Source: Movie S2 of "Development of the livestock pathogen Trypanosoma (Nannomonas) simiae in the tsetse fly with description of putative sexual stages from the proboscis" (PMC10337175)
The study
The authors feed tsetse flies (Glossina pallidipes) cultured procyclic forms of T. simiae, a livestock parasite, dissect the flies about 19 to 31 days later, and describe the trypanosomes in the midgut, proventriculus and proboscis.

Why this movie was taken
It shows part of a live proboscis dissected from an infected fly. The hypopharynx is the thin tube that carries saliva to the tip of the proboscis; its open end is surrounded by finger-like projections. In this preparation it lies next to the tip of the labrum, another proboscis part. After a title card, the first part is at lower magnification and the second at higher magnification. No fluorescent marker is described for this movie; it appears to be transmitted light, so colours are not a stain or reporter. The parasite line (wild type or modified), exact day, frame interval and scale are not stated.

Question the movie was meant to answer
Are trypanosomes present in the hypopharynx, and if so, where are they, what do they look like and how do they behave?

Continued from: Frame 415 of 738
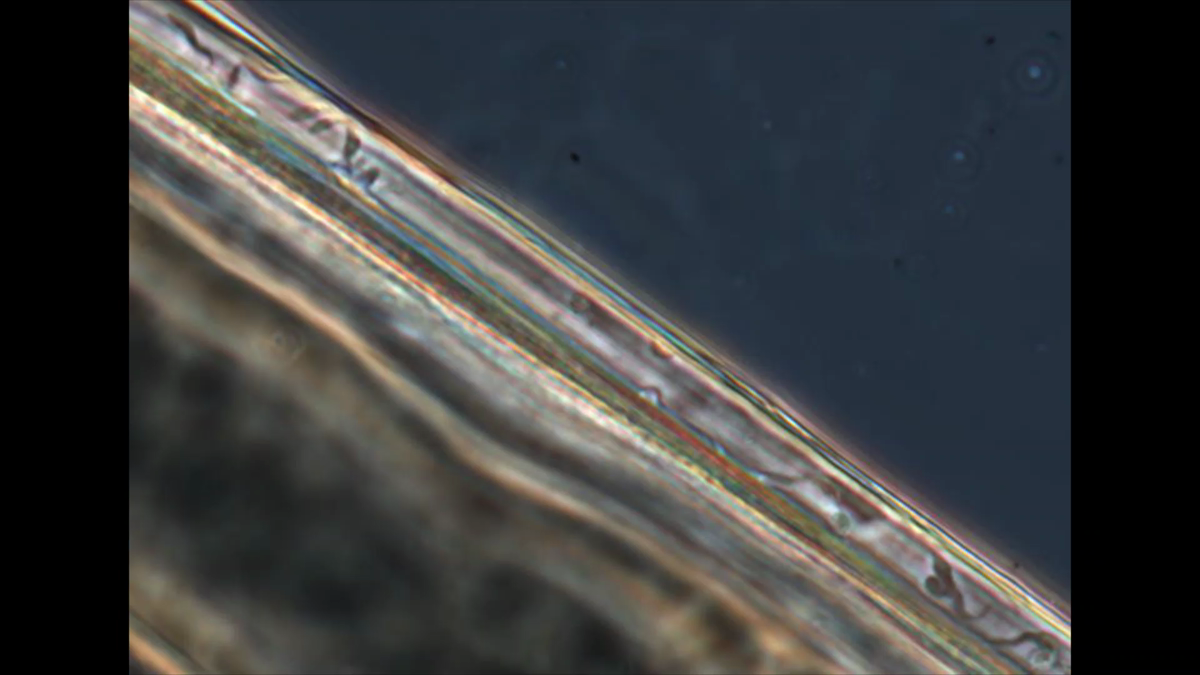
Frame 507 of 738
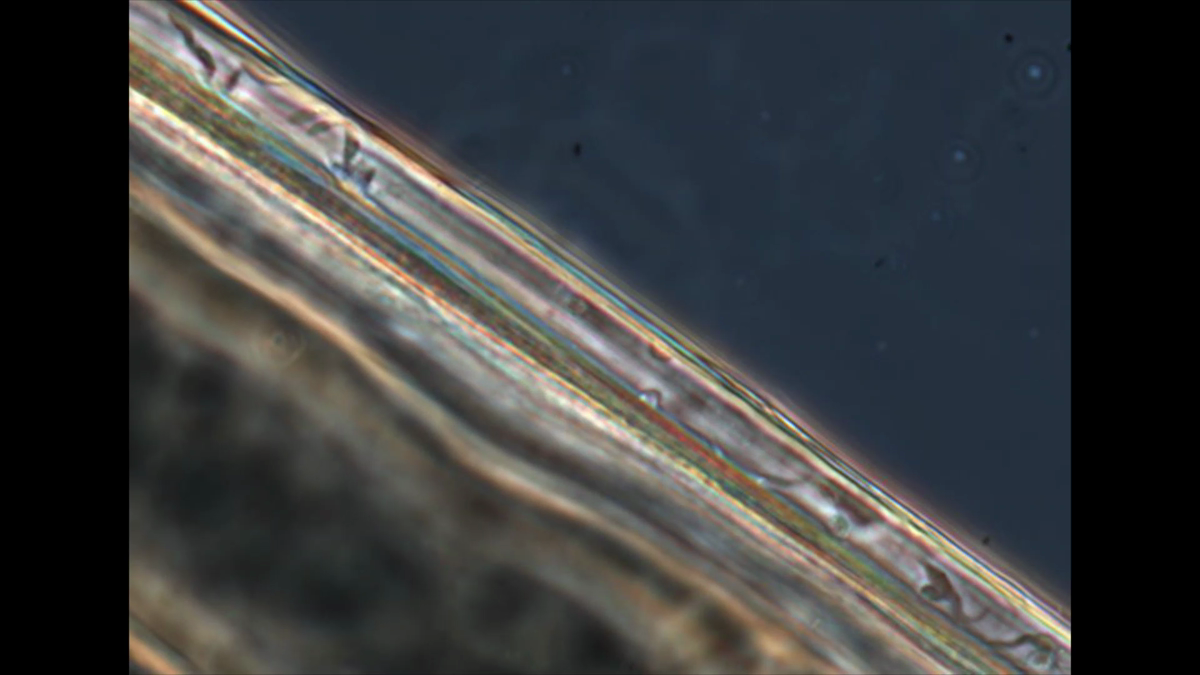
Several trypanosomes in this stretch of the hypopharynx are alive and flexing. The most active, the sinuous cell at one end, draws up into an arch, straightens by about frame 463, then becomes a longer, dark wave with one end beside its short neighbour. The channel walls and a rounded body further along stay the same, so refocusing cannot explain it. A beating flagellum attached along the body would produce such bending, though the views are too widely spaced to follow single beats.

Among the short cells a little further along, a dark one twitches and turns, and a fine thread beside it, probably a flagellum, shifts. At the other end of the stretch, the folded cell in the thread-bearing group repeatedly opens into a V and closes again, while the looped cell beside it stays still. A pair of short oblique bodies fades and darkens again slowly without bending, probably because they lie at another depth; these may be quiescent, stuck or dead.

Every moving cell stays in its own short stretch despite open channel nearby. Each may be held by one end, caught against the wall, or swimming with reversals that cancel out. With no shared drift, saliva is not visibly flowing. The flexing shows viability, not metacyclic maturity.

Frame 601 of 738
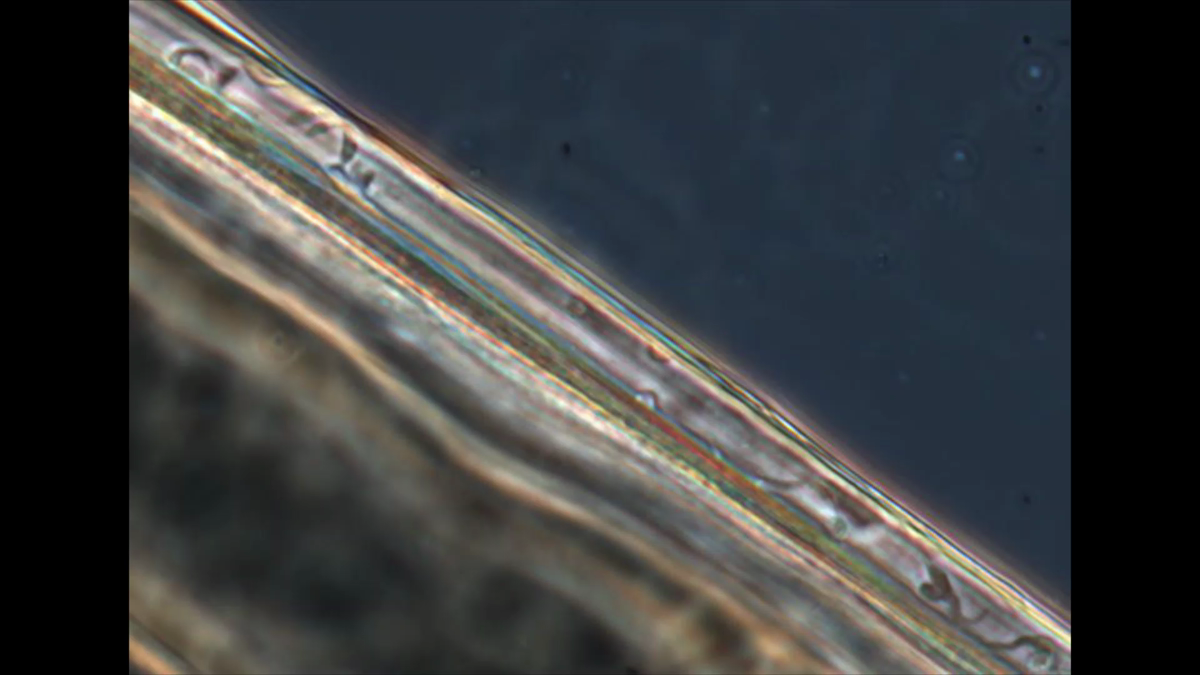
The flexing trypanosome keeps beating in place, going through repeated cycles of bending. From its extended, wavy form it curls into an arch, straightens again, arches once more, then ends folded into a tight hook, all within about one body length of the hypopharynx. The walls and the looped and rounded bodies further along stay unchanged through these bends, so this is active flagellar work rather than drift or refocusing.

The end beside its short neighbour stays roughly in place while the opposite end swings most. This strengthens the idea that the cell is held at one end, by attachment or by snagging on the wall or its neighbour. If the flagellum were the anchor this would resemble an epimastigote, but the ends cannot be told apart, and a trapped metacyclic could look the same.

Other cells move less. The neighbour itself changes from an upright bar toward a wedge late in the interval. Further along, a fine thread, probably a flagellum, arches into a loop and relaxes beside a short dark cell that goes on twitching. The folded cell in the thread-bearing group flexes at first and then is nearly still. The pair of short oblique bodies shows no bending. No cell travels along the open channel and there is no shared drift, so saliva still appears stationary.

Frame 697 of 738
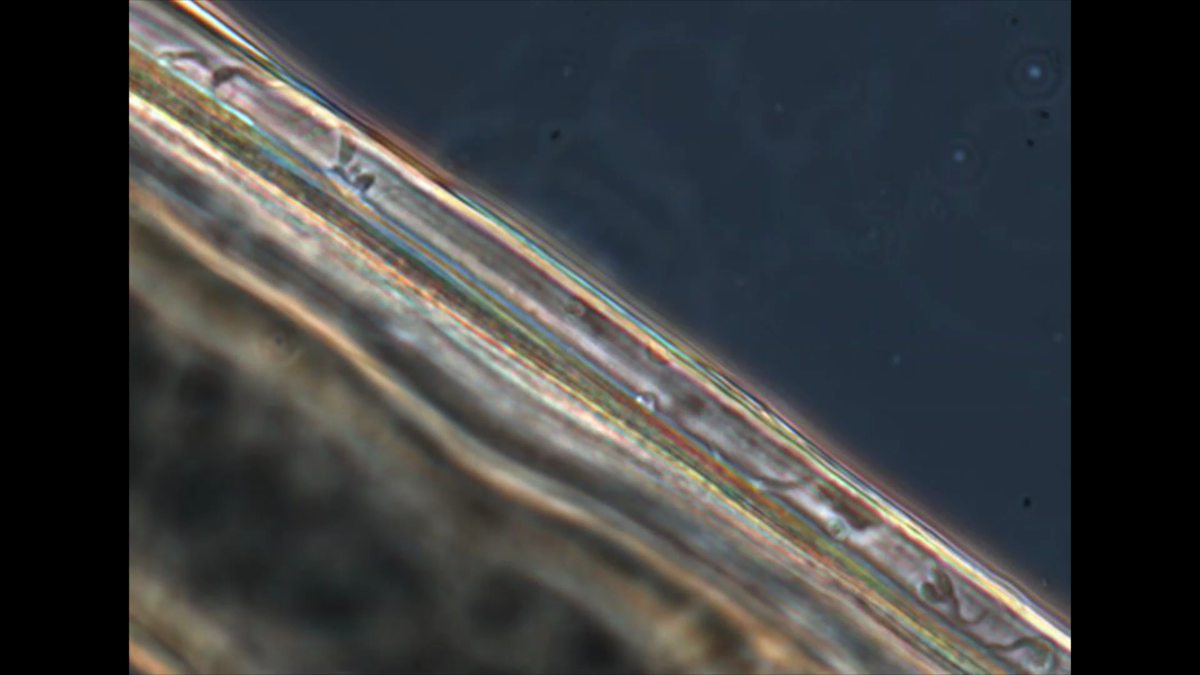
The flexing trypanosome goes on beating without getting anywhere: it holds its hook for several views, opens into a wavy form around frame 625, and draws up into an arch again from about frame 655, still within the same short stretch of the hypopharynx. The channel walls and the rounded and looped bodies further along barely change at the first of these bends, so the flagellum must be doing the work. Bending repeatedly without progress, with open channel nearby, still favours a cell held or trapped at one end, though no anchor is visible.

It is not alone. Its short neighbour shifts its wedge-like outline early in the interval while the focus is steady, and the short dark cell further along keeps twitching beside its thread. The folded cell in the thread-bearing group makes only slight movements.

At the end of the interval, a focus shift makes the pair of short oblique bodies fade and alters the outlines of the others. The pair have probably not swum off; they lie at a different depth in the lumen, so any single view may miss some parasites. The flexing cell's last flattened shape, and the arched outline of its neighbour, are equally uncertain. The channel contents show no shared drift, so saliva is still not visibly flowing. Parasite stage remains unresolved.

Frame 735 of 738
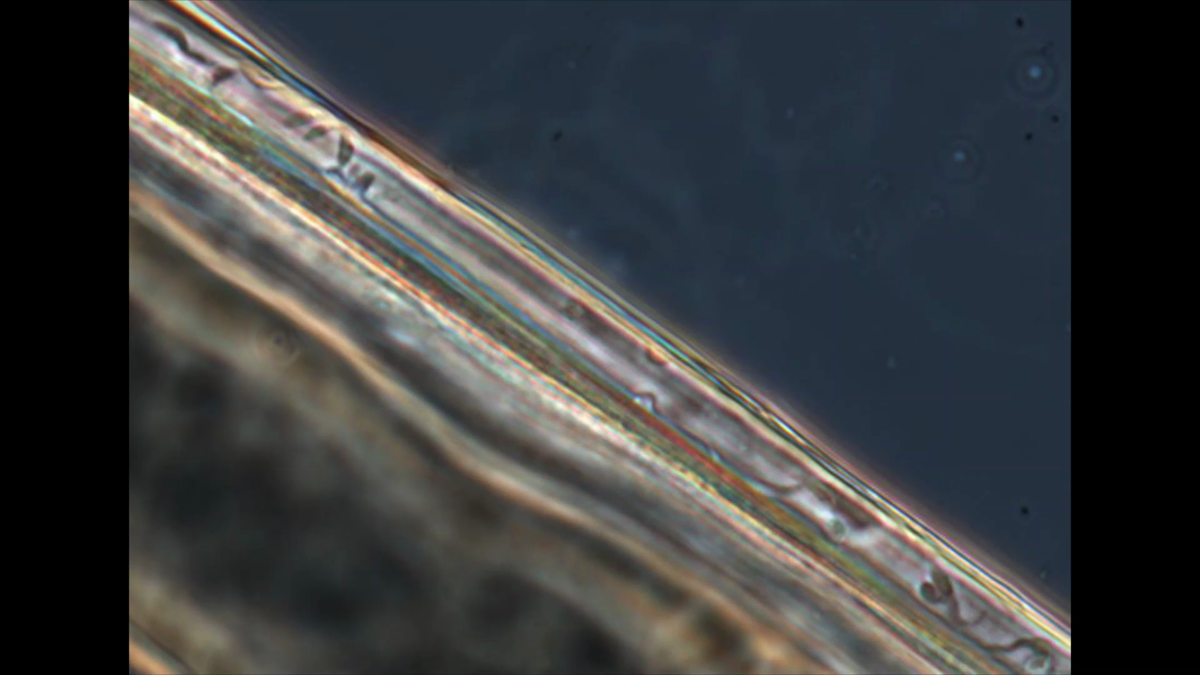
The short oblique trypanosomes that faded earlier darken again in their old places as focus returns, confirming that they had not swum off but lay at another depth in the hypopharynx. This pair still shows no bending of its own, so whether the cells are resting, stuck or dead remains open.

The flexing cell goes from a pale, flattened arch to a dark, extended wave reaching toward its short neighbour. Refocusing accounts for some of that sharpening, but the shape matches its earlier bending cycle and still changes once focus has settled, so it is still beating within the same short stretch. The short dark cell with the thread also twitches in the last views, while the thread-bearing group at the other end stays put. Saliva shows no flow.

Overall, the movie supports live trypanosomes inside the saliva channel, crowded near the opening and sparser further back. One cell bends most strongly, several others flex or twitch in both stretches, and some stay still. All move in place: no cell was seen escaping or travelling along the tube. Their location would suit onward transmission, but metacyclic maturity and infectivity remain untested here.

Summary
In related Nannomonas trypanosomes, epimastigotes attached in the labrum give rise to cells that enter the hypopharynx and mature into metacyclics, which saliva carries into the host. This movie shows only that final compartment, after a title card that ends just before frame 91. At lower magnification (frames 91–409), the hypopharynx holds a crowd of small bodies behind its finger-like tip, thinning toward the labrum. Much of their changing outline comes from refocusing, but when focus is steady (for example near frames 229, 343, 373 and 403) individual bodies still change shape while the walls and labrum do not, so many are live cells moving in place. None visibly leaves, and saliva does not visibly flow.

At higher magnification (from frame 415), curved and thread-bearing trypanosomes lie within the channel walls, probably further from the tip. One flexes most: arched and straightening by frame 507, hooked by frame 601, opening and arching again by frame 697, and extended at frame 735. Others move less: a folded cell opens and closes until about frame 517, a short dark cell twitches beside its thread, and the flexing cell's neighbour changes from a bar to a wedge. A pair of short oblique bodies stays still; it fades near frame 697 and returns in place, having merely gone out of focus. Flagella therefore drive bending in several cells without net travel.

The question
The movie answers in large part. Trypanosomes are present: frames 415, 507 and 735 show slender, wavy cells bounded by the hypopharynx walls, and repeated bending of individual cells shows that they are alive. They are crowded behind the open tip, with fewer further back. In shape, they range from short and oblique to long and sinuous, some with thread-like ends; rounded bodies are uncertain. In behaviour, they flex and twitch in place, one strongly and several weakly, while some stay still; none swims along the tube or leaves through the tip. This matches T. congolense, in which trypanosomes in the hypopharynx move vigorously on the spot with little movement along it (PMC5606065). Without a stage marker or infectivity test, the movie cannot show that these cells are metacyclics.

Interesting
First, cells beat repeatedly beside open channel without advancing, and the most active swings mainly at one end. It may be attached by its flagellum or snagged. I am confident of the bending, but not of an anchor. In T. congolense both attached and unattached forms occur in the hypopharynx (PMC5606065). The views here are too sparse to follow single flagellar beats; faster, high-resolution imaging and electron microscopy could look for an attachment site.

Second, activity differs among neighbours: some flex, some twitch, and a few, such as the oblique pair and a looped cell, show no bending of their own. Still cells could be quiescent, stuck, or damaged by dissection. The contrast is fairly secure, the cause unknown. Viability dyes and timed imaging after dissection could separate these.

Third, parasites seem denser near the outlet, while long, thread-bearing cells occur deeper. This might reflect entry through the tip, displacement by saliva, or stages sorted along the tube. Confidence is low: focus varies and only one proboscis is shown. Mapping cells through whole hypopharynges from several flies, with nucleus–kinetoplast staining and metacyclic surface-coat markers, would test it.

